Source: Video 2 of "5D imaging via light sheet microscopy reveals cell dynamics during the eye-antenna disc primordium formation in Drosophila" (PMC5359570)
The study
The authors film the dorsal half of the head of living Drosophila embryos, from about stage 13 to 16, by dual-illumination light sheet microscopy, to follow the cells of the eye-antenna disc primordium (EADP), the precursor of the larval eye-antenna disc.

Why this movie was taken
It is the main tracking record of an unperturbed embryo carrying en-GAL4 driving UAS-H2B-RFP (nuclei, magenta, engrailed expression) and CD-GFP (green, an eye gone enhancer used as EADP marker). It is a single-panel 3D rendering. Computed surfaces mark tracked nuclei: green, CD-GFP only; yellow, EECs (en-expressing cells assigned to the EADP by tracking backward); orange, EECs that also express CD-GFP. Lines in the tilted view at the end are tracks coloured by time (bar 0 to 276). Stacks were taken every 3 min at 25 °C, each in 40 s; the tracked period is 0 to 273 min. Grid squares 20 µm.

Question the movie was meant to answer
Where are the EECs at the start, how do they move over time, and when and where does CD-GFP appear?

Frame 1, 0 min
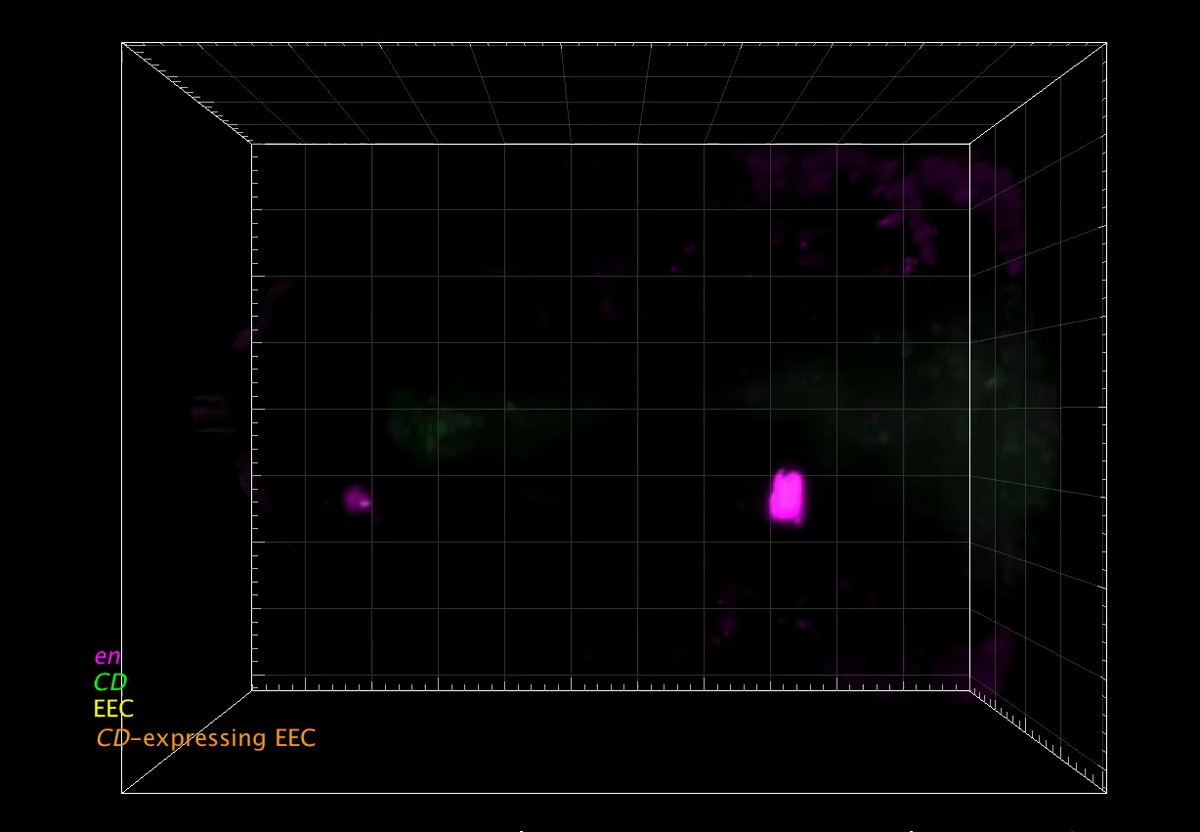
The system is the dorsal head of a *Drosophila* embryo at about stage 13, where ectodermal cells are being set aside as the eye-antenna disc primordium, the source of the larval disc that builds the adult eye, antenna and much of the head capsule. The widely accepted view is that it gathers cells from several head segments, but gynandromorph fate mapping argues that it comes from the antennal segment alone (PMC9836018). It is carried inward with the dorsal pouch as the head involutes. Two reporters follow it: H2B-RFP labels nuclei of engrailed-expressing cells, a posterior-compartment marker, and CD-GFP reports an enhancer of the Pax gene *eye gone*. Tracking asks where the engrailed cells that join the primordium begin, how they travel, and when they switch on CD.

At the start, no primordium can be recognised. H2B-RFP is weak, with nuclei mainly in patches along the two flanks at one end of the volume, probably segmental engrailed domains; GAL4 relay and RFP maturation delay mean faint signal need not mean little engrailed. CD-GFP is only a dim haze near the midline, without discrete cells, so it may be background. The one intense RFP body, about 10 by 16 µm, is too large for a typical single nucleus and could be a cell cluster or debris. No tracked cell is marked yet.

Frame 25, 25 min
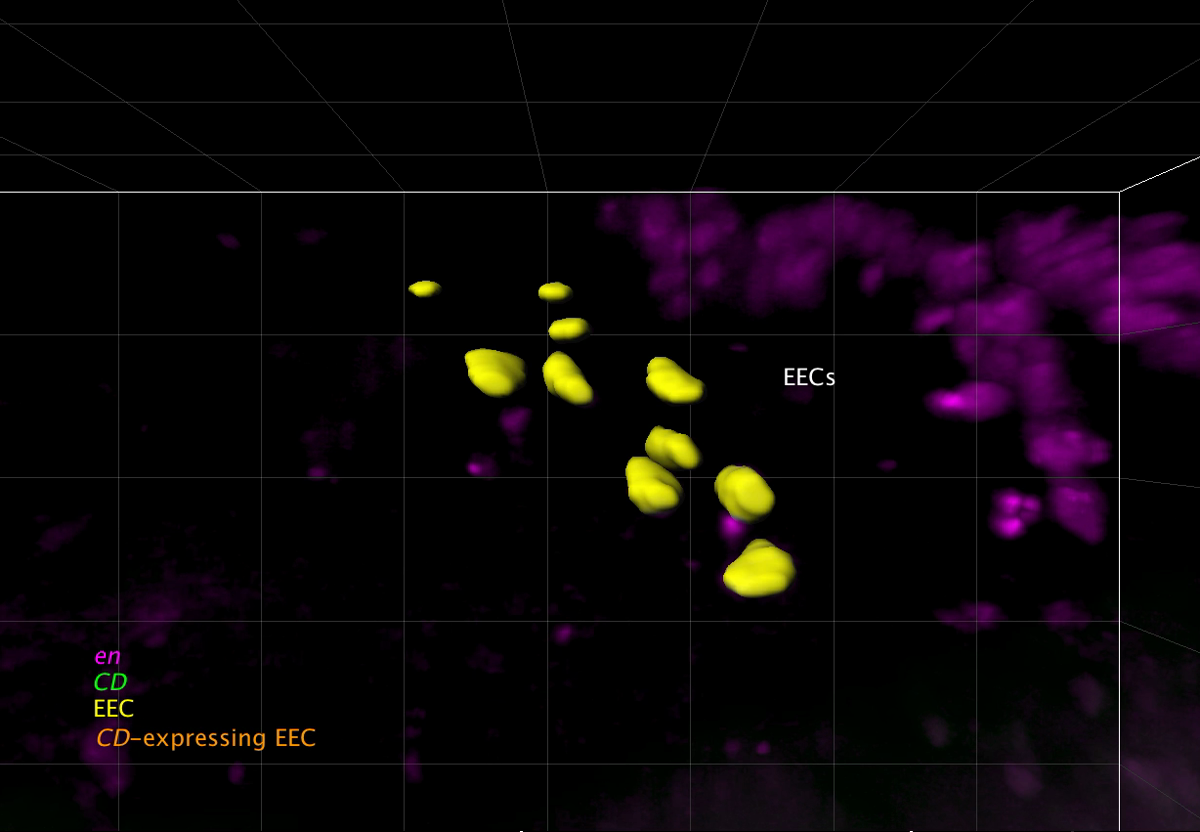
The future EECs begin as a loose, scattered population on one flank of the dorsal head, not as a compact primordium. Ten nuclei are now marked, spread over roughly 50 by 45 µm in an oblique band that runs from the lateral margin toward the midline. They lie apart from the denser, brighter engrailed domains nearby. Before marking, several of these nuclei carried only faint H2B-RFP, so the cells may have switched on engrailed recently or express it weakly. Their spread alone cannot show how many head segments they come from; in a side view of another embryo from the study, EECs emerge as one cluster just in front of the dorsal ridge. None is marked as CD-expressing, but whether engrailed activity precedes CD-GFP in these cells can be judged only if CD-GFP appears in them later.

No migration is visible: the nuclei keep their relative positions as the view magnifies, so this is probably one held time point rather than 25 min of development. The small, intense RFP bodies, including a three-lobed cluster, may be fragmenting apoptotic nuclei, which are common in the embryonic head.

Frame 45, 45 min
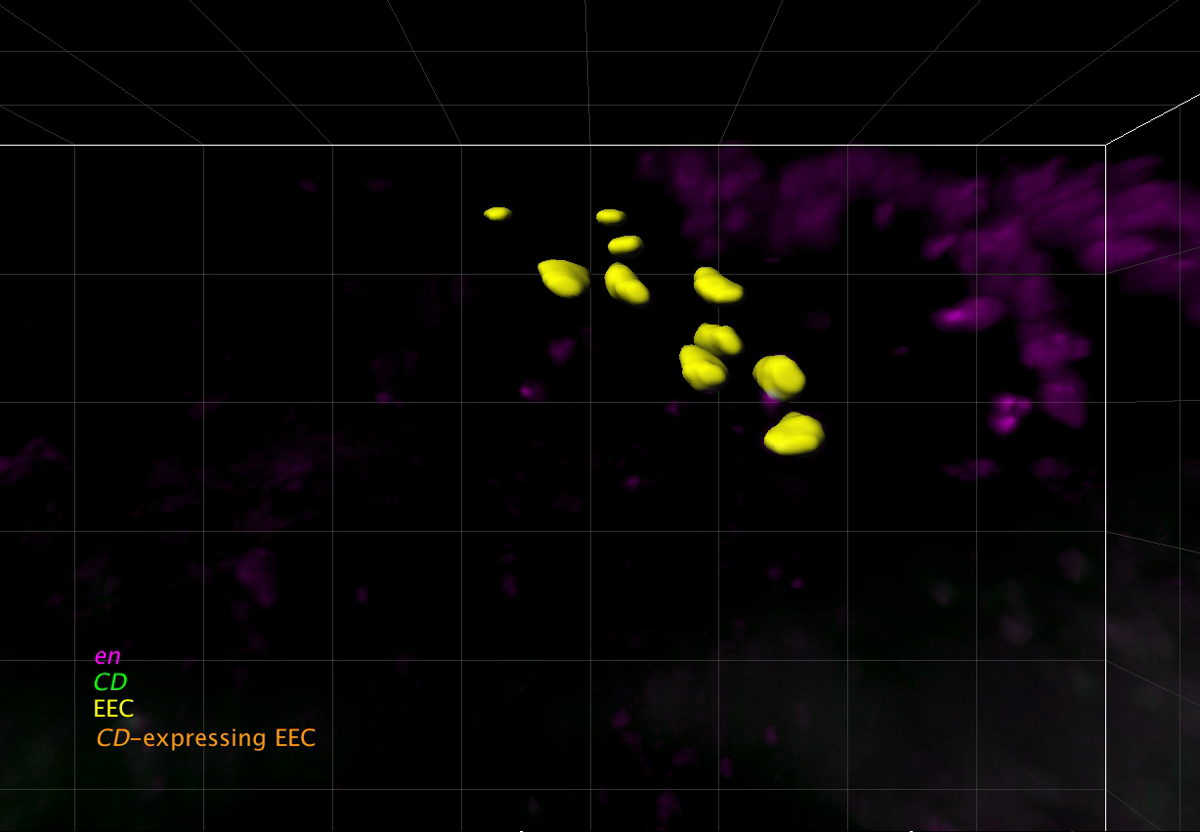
The future EECs do not visibly move, divide or change reporter state over this interval. The same ten nuclei keep their order and neighbours, and the apparent compaction of their band comes from a tilt and zoom of the rendering, since untracked nuclei shift with it.

Even the three-lobed RFP body persists unchanged. If it is a dying nucleus, 20 min of development should have rounded, broken up or displaced its fragments, which strengthens the reading that one time point is being held. The lack of movement therefore says nothing about how motile these cells are.

The EECs are still a dispersed set, recognised only because backward tracking reveals their later membership. None is marked as CD-expressing.

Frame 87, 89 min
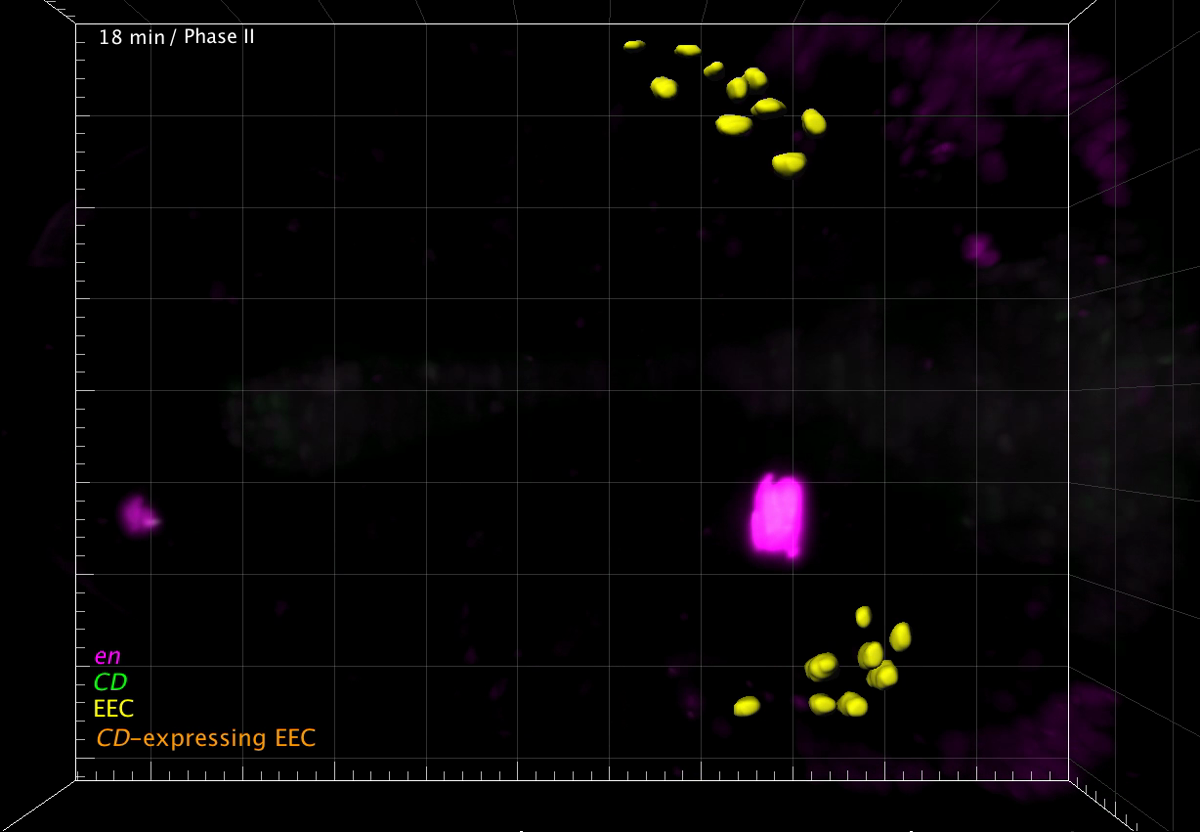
The EECs turn out to be bilateral and begin moving toward the anterior together. About eight marked nuclei lie on the opposite flank, roughly mirroring the first ten, as expected for a paired primordium. The movie clock reads 0 min only just before this interval and now reads 18 min, confirming that the earlier notes described one held time point.

In Phase I the nuclei mostly shuffle locally. From about 6 to 18 min both groups shift anteriorly, a change the authors mark as Phase II at 12 min. Group averages move only about 8–10 µm, and two intense RFP bodies travel similarly, so much of this may be shared tissue movement or embryo drift. The rear cells advance farther than those in front, shortening the group whose start was not seen earlier from about 47 to 34 µm. Tissue-wide contraction during head involution could do this, as could active cell rearrangement.

No EEC is marked for CD; the midline haze has not brightened.

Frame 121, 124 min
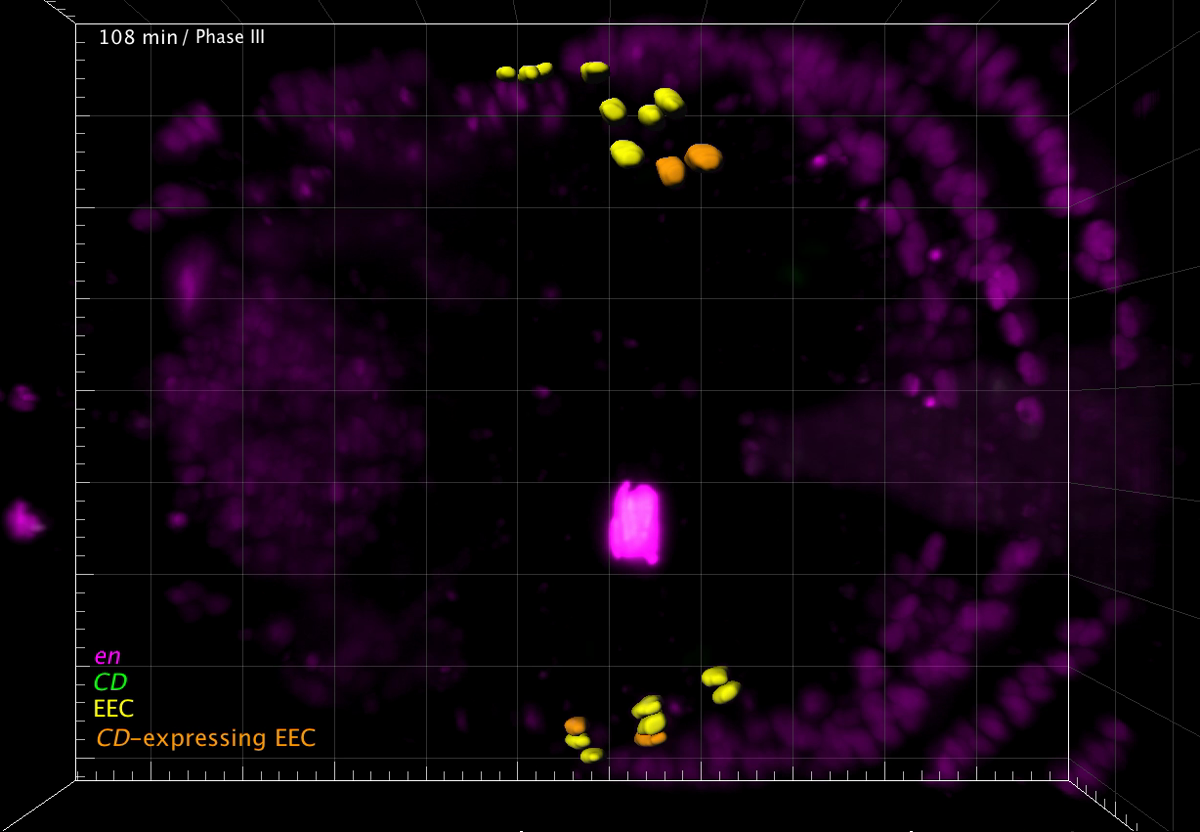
The EECs keep moving anteriorly, and some now switch on *eye gone* enhancer activity. By the movie clock this covers 18 to 108 min, paused at 78 min, when the first CD-positive EEC appears at the posterior, midline-facing edge of its group. By 108 min its neighbour is marked too, as are at least two cells in the opposite group, one of them at the front. Onset is therefore patchy and not matched left to right, and for these cells labelling by *engrailed* does precede detectable CD, though reporter delay hides the true timing.

The groups advance about 26 and 44 µm. Two intense RFP bodies move 25–31 µm, apparently as one rigid pair, so sample drift could supply much of this, and only the second group clearly exceeds it. Yet a gap opens between the first group's rear cells and the dorsal ridge after 78 min, and in a side view of another embryo EECs likewise pull ahead of the ridge, so part of the advance is probably real. Both groups shift sideways in the same direction, suggesting embryo roll. The earlier shortening does not continue; cells regroup into small clumps.

H2B-RFP accumulates, revealing trunk *engrailed* stripes approaching the midline. The midline haze retreats posteriorly between them, probably autofluorescent yolk or amnioserosa during dorsal closure rather than CD-GFP.

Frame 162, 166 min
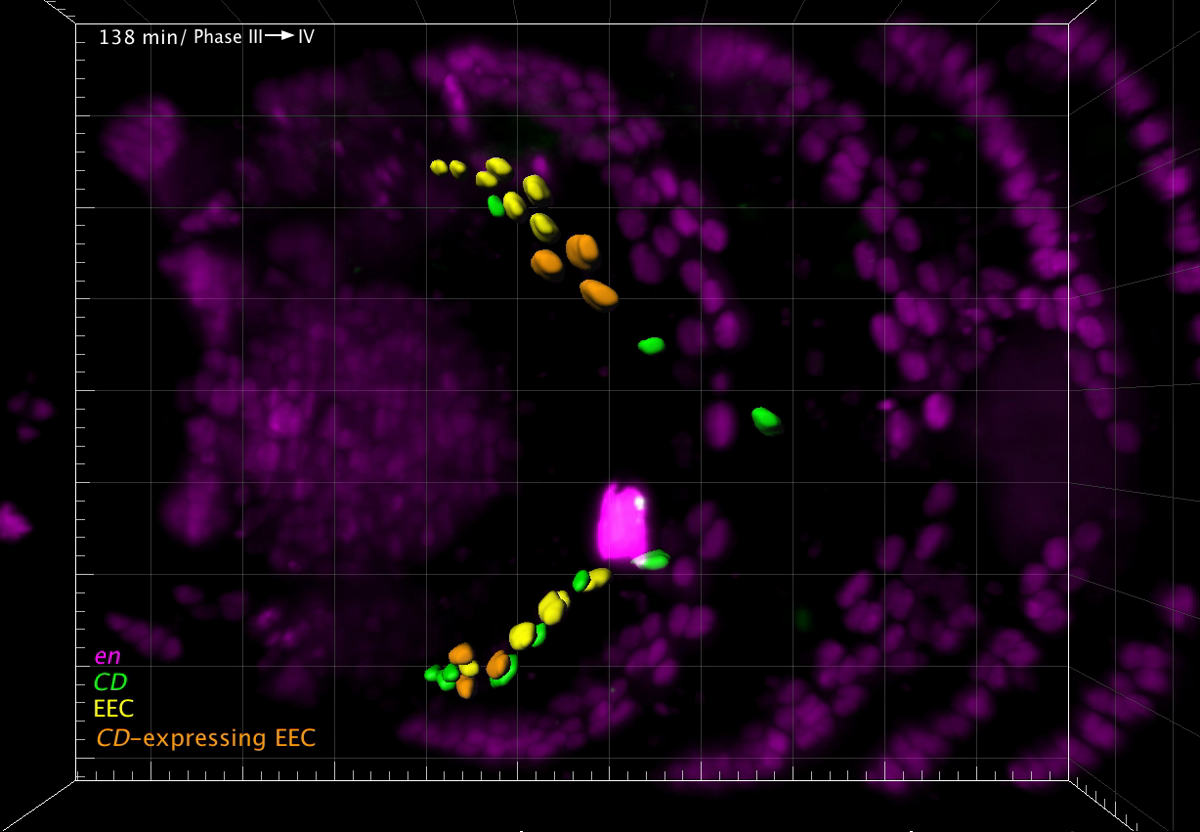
The primordium becomes a mixed population, converges on the midline, and the dorsal ridge begins to slide over it. By the movie clock this covers 108 to 138 min, with pauses at 126 and 138.

CD-only cells appear by 126 min, mostly among the EECs of one side, and a few join the other group by 138. The *eye gone* enhancer therefore does not need detectable *engrailed* activity. The side bias could be real, or reflect detection and tracking. About three EECs per group are now CD-positive.

Both groups advance roughly 20–28 µm anteriorly and 18–22 µm toward the midline, drawing out into oblique files. The large RFP body hardly moves, and roll cannot bring both sides inward, so this is probably real tissue movement.

The engrailed-positive dorsal ridge moves faster. Near the midline a CD-only cell, ahead of ridge nuclei at 126 min, lies behind them at 138, as if the ridge passed over it. That fits folding during head involution, with the primordium moving underneath, though depth is not directly visible.

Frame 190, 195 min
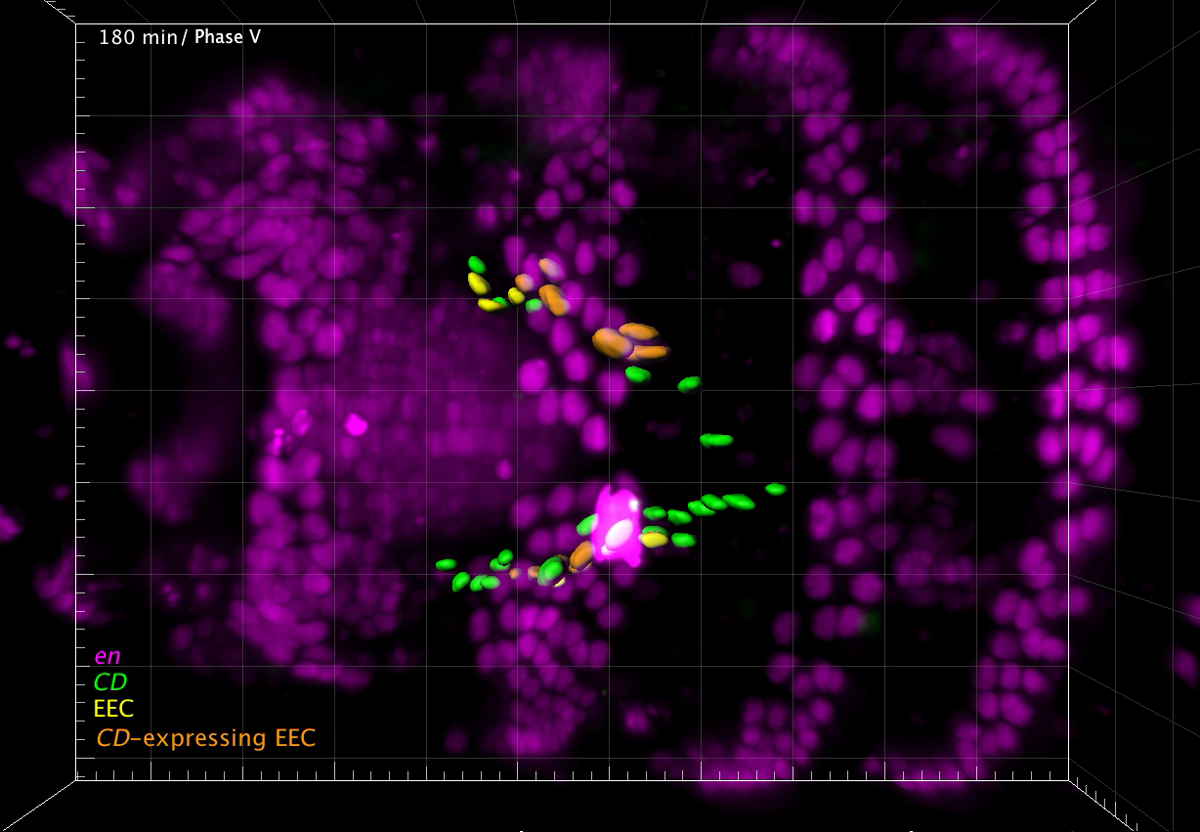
The primordium is now inside the head, and it turns around: while the dorsal ridge, then the T1 segment, pass over it, it stops advancing and starts to draw backward. By the movie clock this is 138 to 180 min, paused at 162, when the authors mark all EECs as invaginated. The engrailed-positive dorsal ridge advances about 90 µm and T1 about 70 µm. The front cells of the two groups gain only another 5–7 µm, until about 150–156 min, then move back about 8–15 µm by 180. The reversal therefore begins as invagination finishes, and the EECs end up behind the ridge and overlapped by T1 nuclei. The large RFP body holds still, so drift is unlikely; this strengthens the reading that surface epithelium slides over the invaginated primordium during head involution. A diffuse, deep RFP-labelled mass at the midline also moves backward, so the primordium may be joining a retraction of deeper head tissue.

The two groups still converge, closing from roughly 95 to 55 µm apart, and stretch into long files. Their posterior ends, made of CD-only cells, nearly meet near the midline.

More EECs become CD-positive, leaving few CD-negative. CD-only cells increase on both sides but remain more numerous on one.

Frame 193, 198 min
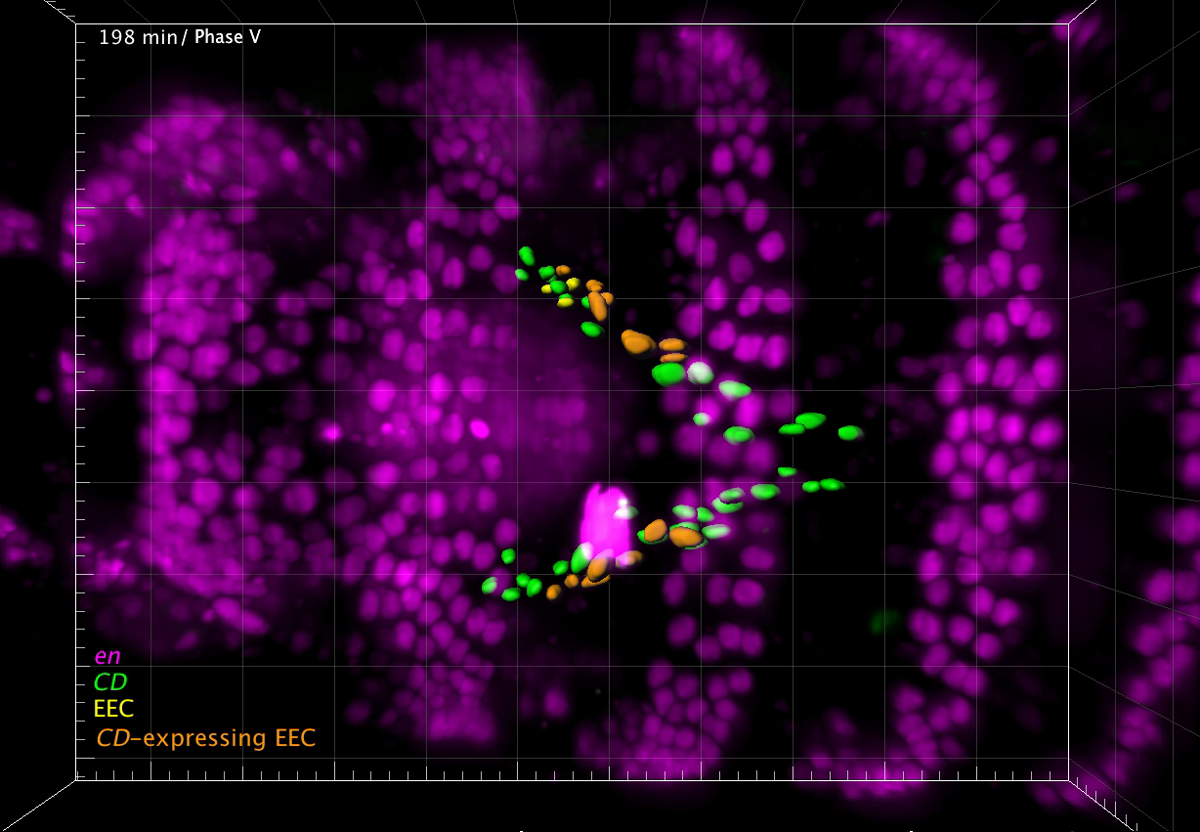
The invaginated primordium keeps drawing backward while the surface epithelium advances over it. From 180 to 198 min on the movie clock, the dorsal ridge, T2 and T3 engrailed stripes move about 18–25 µm anteriorly, and T1 somewhat more at the midline. The front cells of both primordia instead shift about 10 µm posteriorly and a large CD-positive EEC about 5 µm, continuing the reversal that began around 160 min. The large RFP body barely moves, so drift is unlikely; the inward-folded dorsal pouch is probably extending backward as head involution proceeds.

The groups stop converging as a whole and form a V whose posterior arms lie about 10 µm apart and extend beneath T2. Pale CD-only cells there overlap T2 nuclei in projection, so the tint is not evidence of *engrailed* expression.

The last CD-negative EECs on one side turn CD-positive, leaving about three on the other. CD-only cells roughly double in the sparser group, nearing its partner, so the earlier side bias looks more like delayed onset or detection than lasting asymmetry.

